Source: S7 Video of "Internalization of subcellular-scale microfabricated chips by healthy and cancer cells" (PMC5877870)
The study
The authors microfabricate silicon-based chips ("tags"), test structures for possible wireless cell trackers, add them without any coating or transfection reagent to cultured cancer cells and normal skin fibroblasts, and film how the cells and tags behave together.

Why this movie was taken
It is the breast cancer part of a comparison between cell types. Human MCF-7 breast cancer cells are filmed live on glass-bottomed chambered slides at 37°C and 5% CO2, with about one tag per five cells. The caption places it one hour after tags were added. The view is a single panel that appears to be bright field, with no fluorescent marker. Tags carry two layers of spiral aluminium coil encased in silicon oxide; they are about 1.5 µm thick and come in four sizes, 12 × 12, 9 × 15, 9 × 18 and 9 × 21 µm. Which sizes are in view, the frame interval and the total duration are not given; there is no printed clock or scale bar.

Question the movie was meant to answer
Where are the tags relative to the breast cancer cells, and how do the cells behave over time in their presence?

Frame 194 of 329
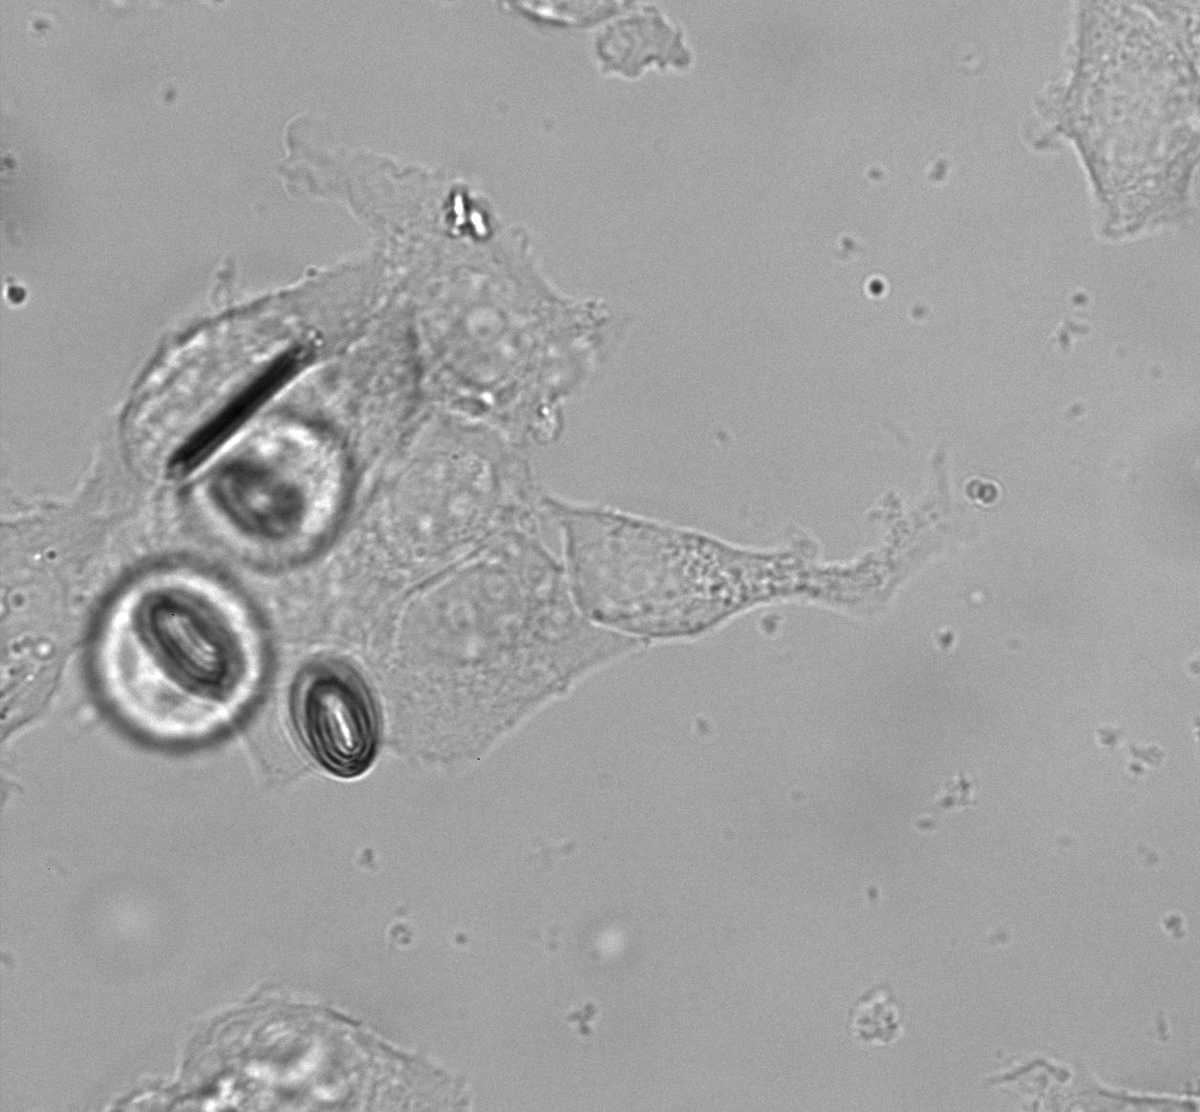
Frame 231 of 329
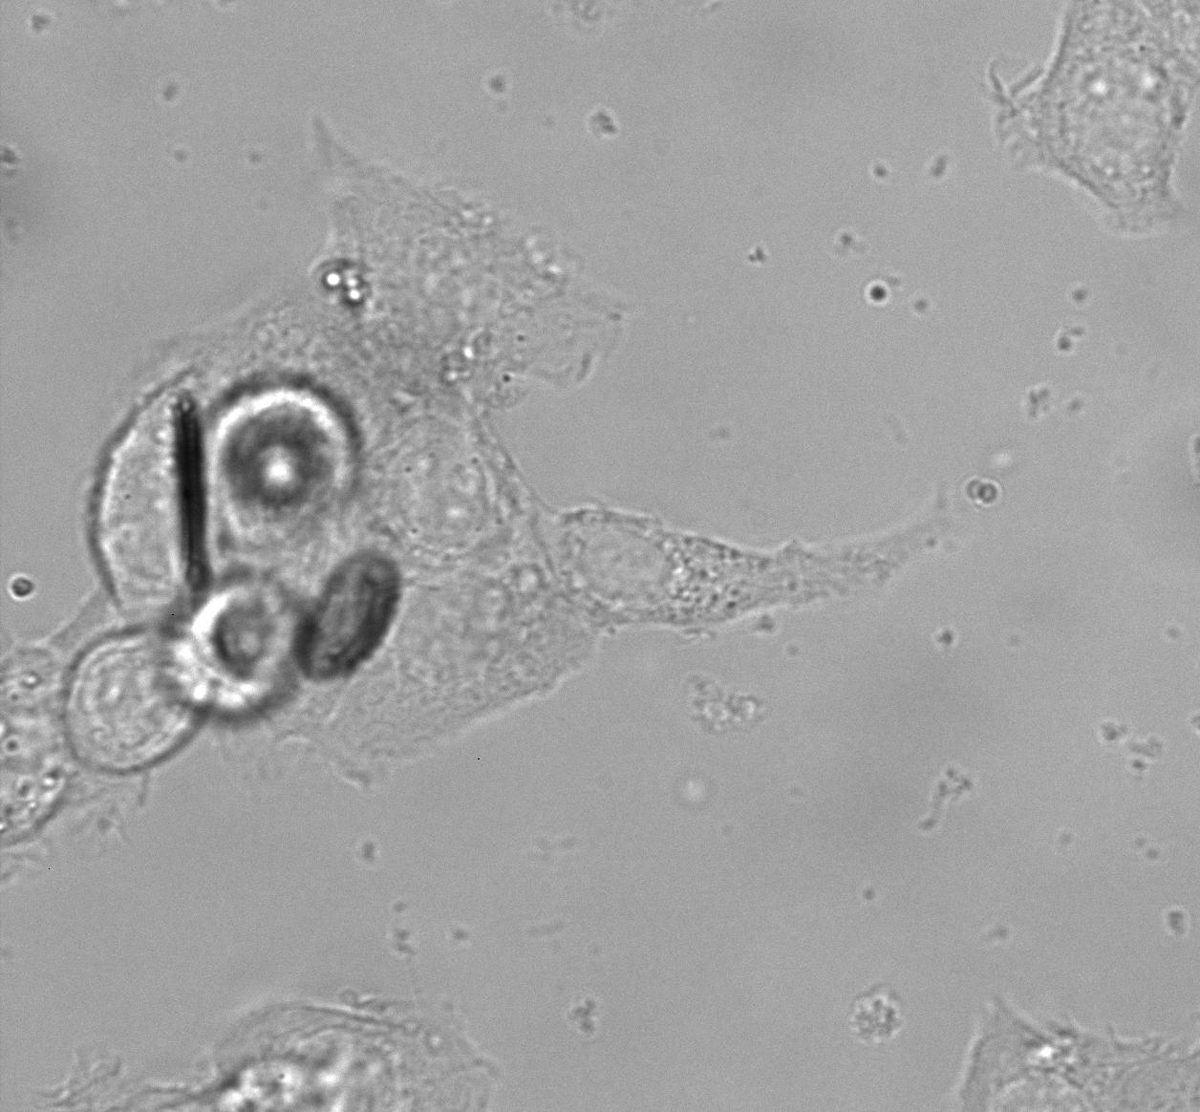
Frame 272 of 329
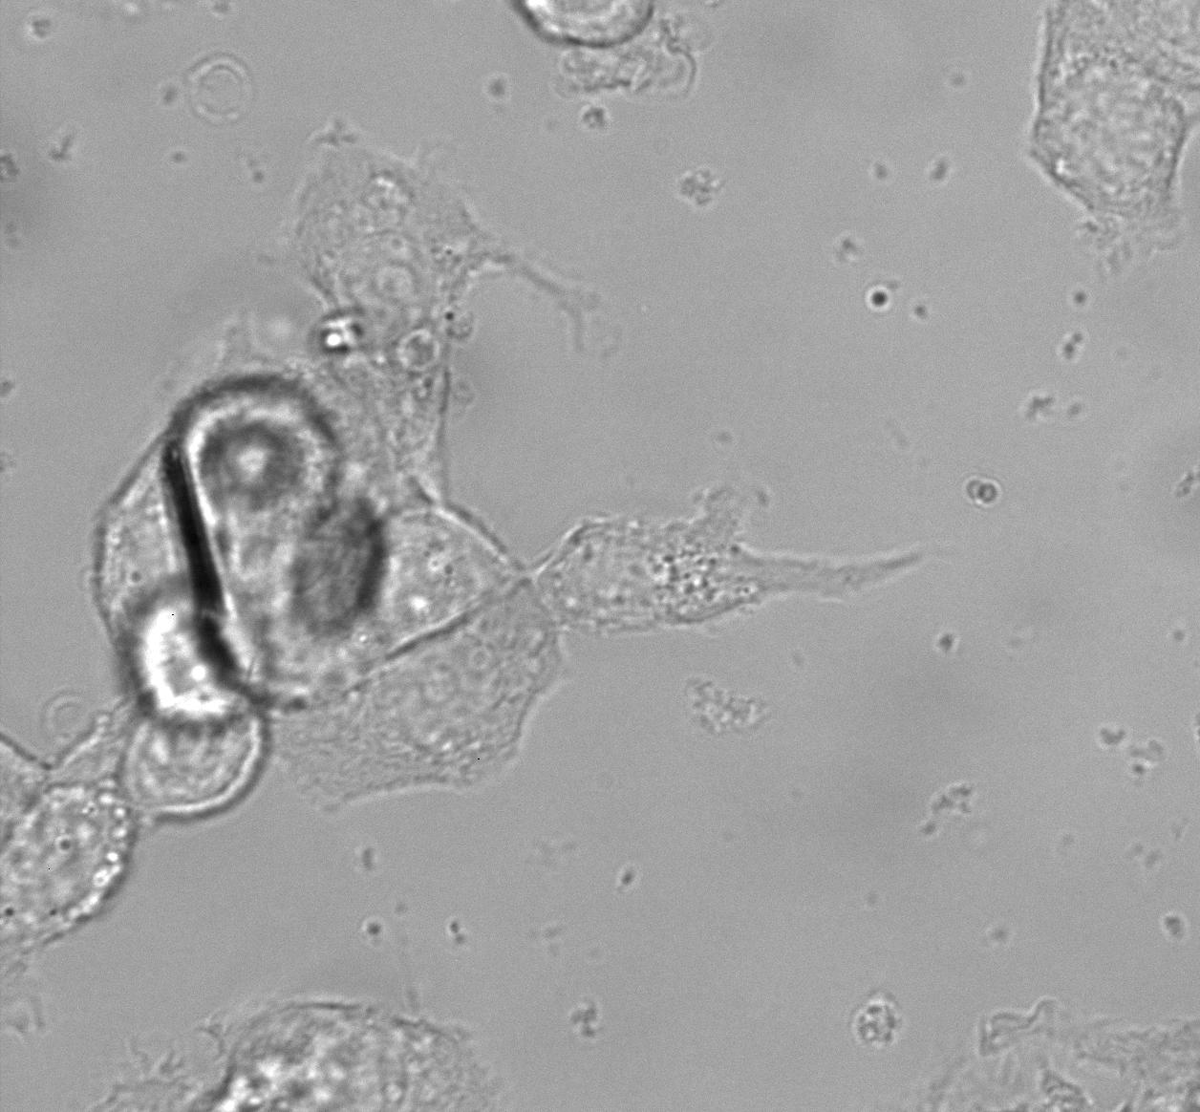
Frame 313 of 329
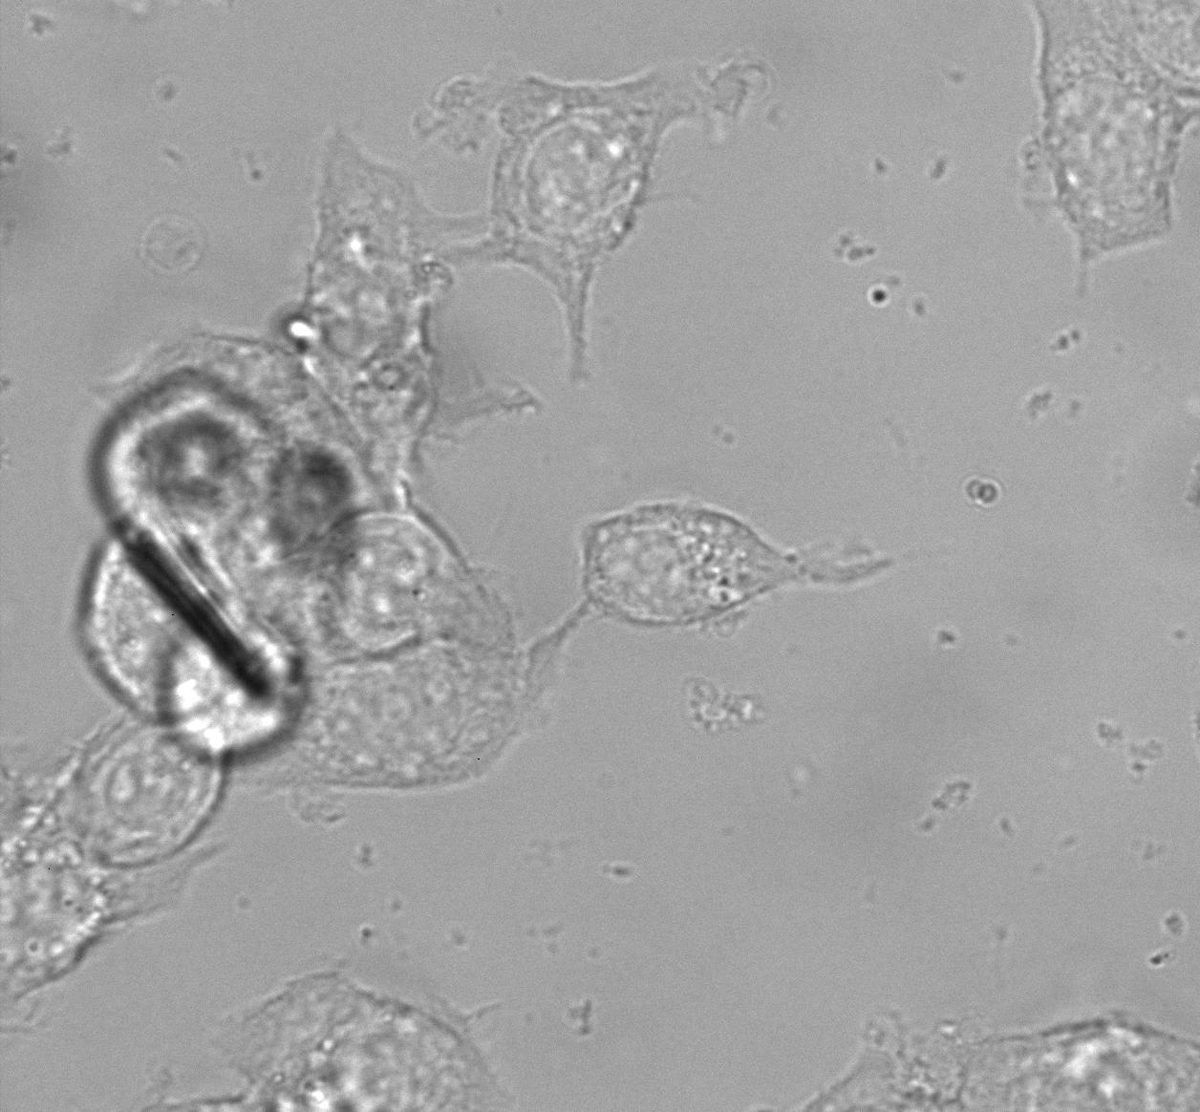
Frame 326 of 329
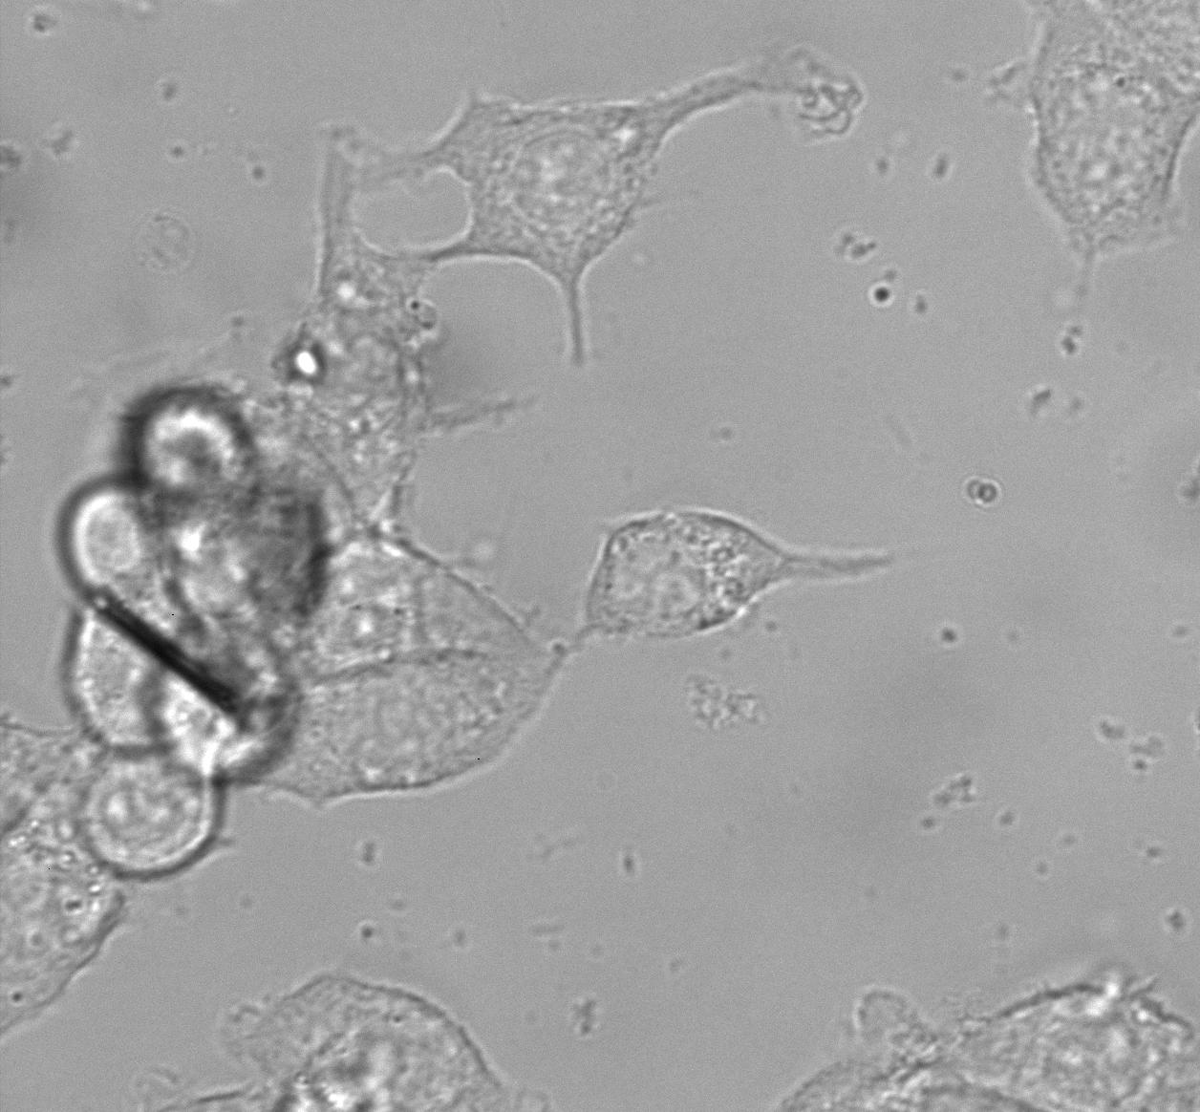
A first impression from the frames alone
A tag-bearing cell stays domed for over 100 frames, then splits into three lobes within a few frames. Seen: the cell domes from about frame 188 and keeps one smooth, thick-haloed outline until frame 319. By frame 326 it shows a round upper lobe, an oval lobe at the free side and a broader mass, and none is resorbed by frame 329. The neighbouring tag-associated cell went from rounding to cleavage in roughly 20 frames, so this rounding lasts much longer. Inference: this could be a prolonged mitosis ending in multipolar cleavage, perhaps because rigid chips disturb the spindle or cortex. It could also be late blebbing or separation of cells that were already stacked. Only three frames follow the split and no chromosomes are visible, so confidence is low.

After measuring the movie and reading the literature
Domed chip-bearing cancer cell probably divides in two
One breast cancer cell carrying a silicon chip stays domed for hours and then pinches apart within a few frames, but the third "lobe" looks like a neighbouring cell that was already there, so this is most likely ordinary two-way division.

First, the limits. This is one event in one cell, and the tests that would decide it (chromosome and membrane labels, z-stacks, a longer film) cannot be run here.

The claim was that a chip-bearing MCF-7 cell stays rounded for over 100 frames and then splits into three, hinting at stalled, multipolar mitosis.

The event is real. A dome carrying an out-of-focus square tag is trackable at frames 200-320 and loses its pattern at 321-322. Its free margin notches from about 3 to 32 pixels between 321 and 325, and an upper and a left lobe separate. There is no sign of a splice or duplicate.

The interpretation is weak for three reasons.

First, the third 'lobe' seems to predate the split. It holds a nucleolus-like spot followed every frame from 298 to 325. As a control, 0 of 200 random seeds in the same cluster tracked as well. Against this, a hand-placed seed near a flat cell's nucleolus tracked less well, and the spot fades briefly at 322-323. A border between dome and mass is visible by 320. That the mass is a separate interphase cell is therefore an inference.

Second, the long dome is a poor proxy for mitosis. The same cell was domed at frames 20-60 and 90-112 without dividing, and from about 246 the outline includes neighbouring material. Two S6 daughters beside a tag stay round to the end, as does one untagged S8 cell in sampled frames. Four rounding-to-split times, read by eye, were about 12, 15-20, 20 and 50-55 frames. All are shorter than this dome, which favours a delay if the dome is mitotic; but the slowest was untagged, and four cells cannot test a tag effect.

Third, the pinch took about five frames, like two division-like events. Brightness fluctuations shared with S8 at zero lag, and its stated 10 hours, suggest 1.8 minutes per frame, so about 10 minutes. The time base is inferred.

I judge two-way division in a stacked cluster most likely (about 70%). Sliding cells (10%), bleb or vacuole (7%), delayed bipolar mitosis (7%) and tripolar mitosis (6%) remain. Cause and mechanism of the doming are untested.

The paper already reports division of tag-bearing MCF-7 cells in this film and S8; S3, S4 and Fig 5 do not show this event. Confinement and asbestos fibres are known to cause multipolar division, and spontaneous multipolar division in MCF-7 is about 1%. What is left as new is one further, incompletely filmed instance.

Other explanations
1. Long mitotic arrest ending in tripolar cleavage (about 6%). For: three masses in projection; a dome of about 130 frames is longer than all 4 rounding-to-split times that I read by eye from sampled frames: about 12 (tagged, S8), about 20 (tagged, S7), about 15-20 (by a tag, S6), about 50-55 (untagged, S8). Against: the spot in the third mass before and after the split; doming predates 188.
2. Delayed but bipolar mitosis (about 7%). For: the onset of true mitotic rounding cannot be seen, and rim radius gave no onset, so a delay up to about 130 frames is not excluded. Against: earlier doming without division; the slowest of the 4 comparisons was untagged (n too small to test tag effect).
3. Two already stacked cells sliding apart (about 10%). For: stacked cluster, merged contours from about 246. Against: no border seen between upper and left lobes before 321; both change shape within 5 frames.
4. Large bleb, vacuole or onset of death (about 7%). For: the film ends 4-8 frames later; the left lobe is clear; the paper shows tag-holding vacuoles. Against: smooth lobes with no shrinkage, fragmentation or retraction by 329.
5. Focus or splice artefact: no support in a check.

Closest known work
PMC5877870 (opened; nearest): same film; successful division of tag-bearing MCF-7 cells. Left as new: only one further probable instance, at the end of the film, with an unusually long dome beforehand.
PMC3382600 (opened, passages): HeLa confined to 3-7 um show delayed mitosis and 3-5 daughters. Same as the proposed idea; differs in external confinement and daughters scored directly.
PMC4891019 (opened, passages): internalised chrysotile causes cytokinesis regression, then multipolar mitoses; fibres rather than chips.
PMC6721694 (opened, passages): 1.37% of unheated MCF-7 cells divided multipolarly, and it cites less than 0.5% from others.
PMC7279308, PMC8446022 (search entries only, not opened): silicon chips in living cells.

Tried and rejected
Registration on a small static debris doublet failed (match 0.20-0.26 except on the reference frame), so positions are raw pixels. Fixed-line kymographs were smeared by motion and are not used. Before 320 the notch measure reads 22-42 px because it picks up the tag-2/dome corner; at 328-329 it jumps to the top of the search window; only 320-325 is used, without 323. Dome-rim radius (93 px at 200, 75 px at 312) gave no onset of mitotic rounding. The tracker's by-eye positive control was poor. Searches on internalised chips and mitosis showed no report of this event.

